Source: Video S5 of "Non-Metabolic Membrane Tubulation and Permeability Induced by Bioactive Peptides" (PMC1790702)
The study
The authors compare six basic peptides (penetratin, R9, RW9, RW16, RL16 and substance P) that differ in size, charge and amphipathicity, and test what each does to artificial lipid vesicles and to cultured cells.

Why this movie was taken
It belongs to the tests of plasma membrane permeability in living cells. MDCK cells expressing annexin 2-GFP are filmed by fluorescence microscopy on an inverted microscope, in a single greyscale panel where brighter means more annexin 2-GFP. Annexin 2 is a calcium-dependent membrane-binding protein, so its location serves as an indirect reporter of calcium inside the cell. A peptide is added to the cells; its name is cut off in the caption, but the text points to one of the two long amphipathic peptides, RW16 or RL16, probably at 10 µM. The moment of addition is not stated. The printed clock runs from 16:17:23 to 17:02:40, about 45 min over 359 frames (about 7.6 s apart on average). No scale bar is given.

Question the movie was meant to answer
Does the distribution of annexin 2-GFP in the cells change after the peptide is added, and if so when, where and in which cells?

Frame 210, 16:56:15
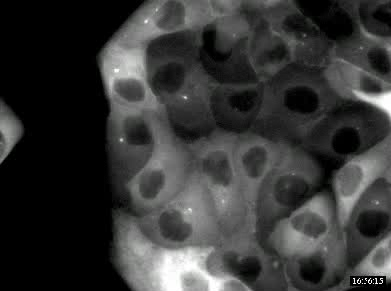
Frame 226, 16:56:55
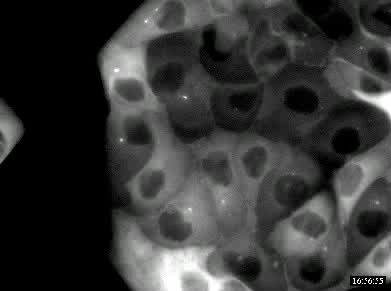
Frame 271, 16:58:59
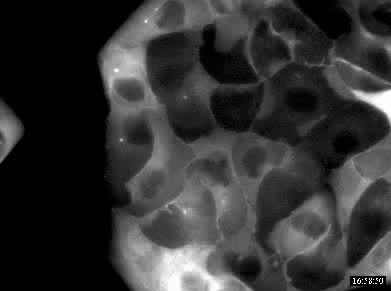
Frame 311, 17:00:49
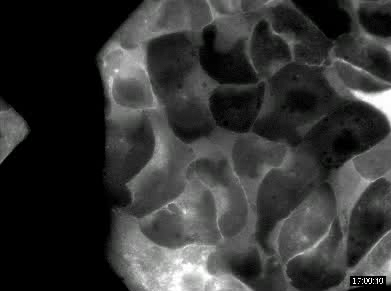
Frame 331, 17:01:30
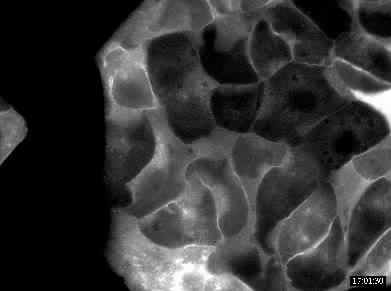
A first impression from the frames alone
A cell stays at rest for tens of seconds beside fully responding neighbours, then switches abruptly. Frames: by frame 256 the gap cell next to it has lost its nuclear shadow, yet the bright cell keeps a crisp nucleus through frame 277 and has lost it by frame 287, about 25 s later. The isolated cell also responds without visible contact with the island. Inference: each cell behaves like a threshold switch, with calcium held until clearance or repair fails, and little effective calcium passes through junctions. The abruptness could also come from cooperative calcium and lipid binding by annexin 2 on top of a smooth calcium rise.

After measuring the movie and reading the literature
Neighbouring cells respond to peptide at different times
After a membrane-active peptide is added, one bright kidney cell moves its calcium-sensing annexin about a minute later than four cells around it, but no more abruptly than most others; part of the apparent jump is a 12-second skip in the recording.

What cannot be decided comes first. The finding proposes a calcium threshold, failing repair and poor passage through junctions. None was measured: there is no calcium dye, no junction block and only one island.

Annexin 2 binds membranes when calcium rises. Here dark nuclear shadows fade as the cytosol loses annexin 2-GFP and outlines brighten. The delay is seen: by nucleus-to-cytosol ratio the bright cell starts 48-70 s after 4 of 4 cells around it, and its half-time is 60-80 s later than theirs. Another nearby cell is 40 s later still.

The abrupt switch is not confirmed. The clock skips 12 s between frames 284 and 285, and frame 286 carries a periodic image step, probably a codec keyframe. Frames 277 and 287 are 35 s apart. The cell is already changing at frame 277, and one of its cytosol spots begins to fall as early as frame 232, so 'at rest' is too strong. The rate accelerates smoothly and is the same before and across the skip. At its steepest the full change would take 56-65 s, against 27-81 s in 11 other cells, 6-8 of which are faster.

Staggering holds across the island: 10 of 17 adjoining pairs differ by 30 s or more. Adjoining pairs differ by 47 s on average, shuffled ones by 55 s (p = 0.16). Three nearest neighbours give 53 against 55 s (p = 0.32, 16 cells), while a simulated wave was nearly always detected. Against this, 4-5 neighbours give p = 0.10 and 0.05, and the left side is later (p = 0.047), so a coarse trend is likely. Brighter cells tend to be later, but stricter versions lose significance. The isolated cell is late, but only its corner is in view.

I conclude that the cells respond at staggered times with graded movement, and that a steady contact wave is unlikely. A smooth calcium rise read by cooperative annexin explains the curves at least as well as a threshold.

Figure 7E/F shows this same island, transposed, under RW16, before and at 10 min. The paper reports the movement and its need for outside calcium, but I found no per-cell timing. The printed start is 16:47:23, its 4 resembling a 1, so the movie lasts about 15 min.

Per-cell annexin 2-GFP half-times after a peptide toxin are already published (PMC12847973). What is left is small: staggering between adjoining cells in one RW16-treated island.

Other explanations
1. Threshold switch, calcium held until clearance or repair fails (10%). For: flat N/C before the rise in A. Against: graded change over about a minute; one of A's cytosol spots falls much earlier. No calcium was measured.
2. Smooth calcium rise read through cooperative annexin binding (45%; can coexist with the best explanation). For: accelerating sigmoid curves. Against: nothing here; needs a calcium dye.
3. The frame 284-286 step is from sampling (85%). For: 12 s skip and probable keyframe; equal rate before and across the skip. Against: A still changes fastest around then, frames 277-286.
4. Annexin level, cell height or optics delay bright cells (25%). For: brightness against half-time rho 0.66, p = 0.007, n = 15; partial on x 0.65. Against: 0.48, p = 0.09 without N and P; N/C half-time 0.49, p = 0.15, n = 10; N/C onset 0.52, p = 0.10, n = 11; bright cell E is early.
5. Contact-by-contact wave at steady speed (10%). For: weak clustering at k = 4-5. Against: p = 0.16 in 17 adjoining pairs, wave simulation.
6. Coarse gradient of peptide arrival plus scatter (40%; can coexist). For: x trend p = 0.047. Against: planar fit R2 0.27, p = 0.12.
7. Lateral drift (under 5%). Against; axial focus was not measured separately.

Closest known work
Nearest: PMC12847973 (opened in passages). A2-GFP and A6-YFP HeLa cells given candidalysin (a peptide toxin), aerolysin or SLO; plots the fraction of cells translocating (A2 about 20% with candidalysin) and half-times for individual cells (A2 about 40 min with candidalysin, 7-8 min with SLO). Same: annexin 2-GFP, peptide or pore former, per-cell half-times. Left as new: only that adjoining MDCK cells in an island under RW16 differ by up to about 80 s.
PMC3931818 (opened in passages): annexin A1 translocation as read-out of irreversible calcium above 20 µM after SLO. Differs: annexin, toxin, cells.
PMC8755444 (opened in passages): candidalysin gives repeated calcium transients, dependent on outside calcium, shown for 12 cells. Differs: calcium sensor, no annexin, no neighbour test seen.
PMC1790702 (source): same island, no per-cell timing found.

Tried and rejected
My first statement that A is at the fast end of 70-170 s is withdrawn: 10-90% times are stretched by slow tails, and by steepest slope A is middling, 6-8 of 11 cells being faster. Template 10-90% times also disagreed with N/C (K 30 against 102 s, G 40 s by template). N/C spots failed where they crossed borders (I, J, R, and probably M); the template failed for S and was unreliable for H, both left out of spatial tests. N/C and template half-times disagree for D (284 against 248) and F (277 against 251). For A, the template's 10% frame (243) is contaminated by neighbours or early cytosol loss. Adjoining pairs were chosen by eye. Movie S4 gives no cells. The last search was refused for quota.

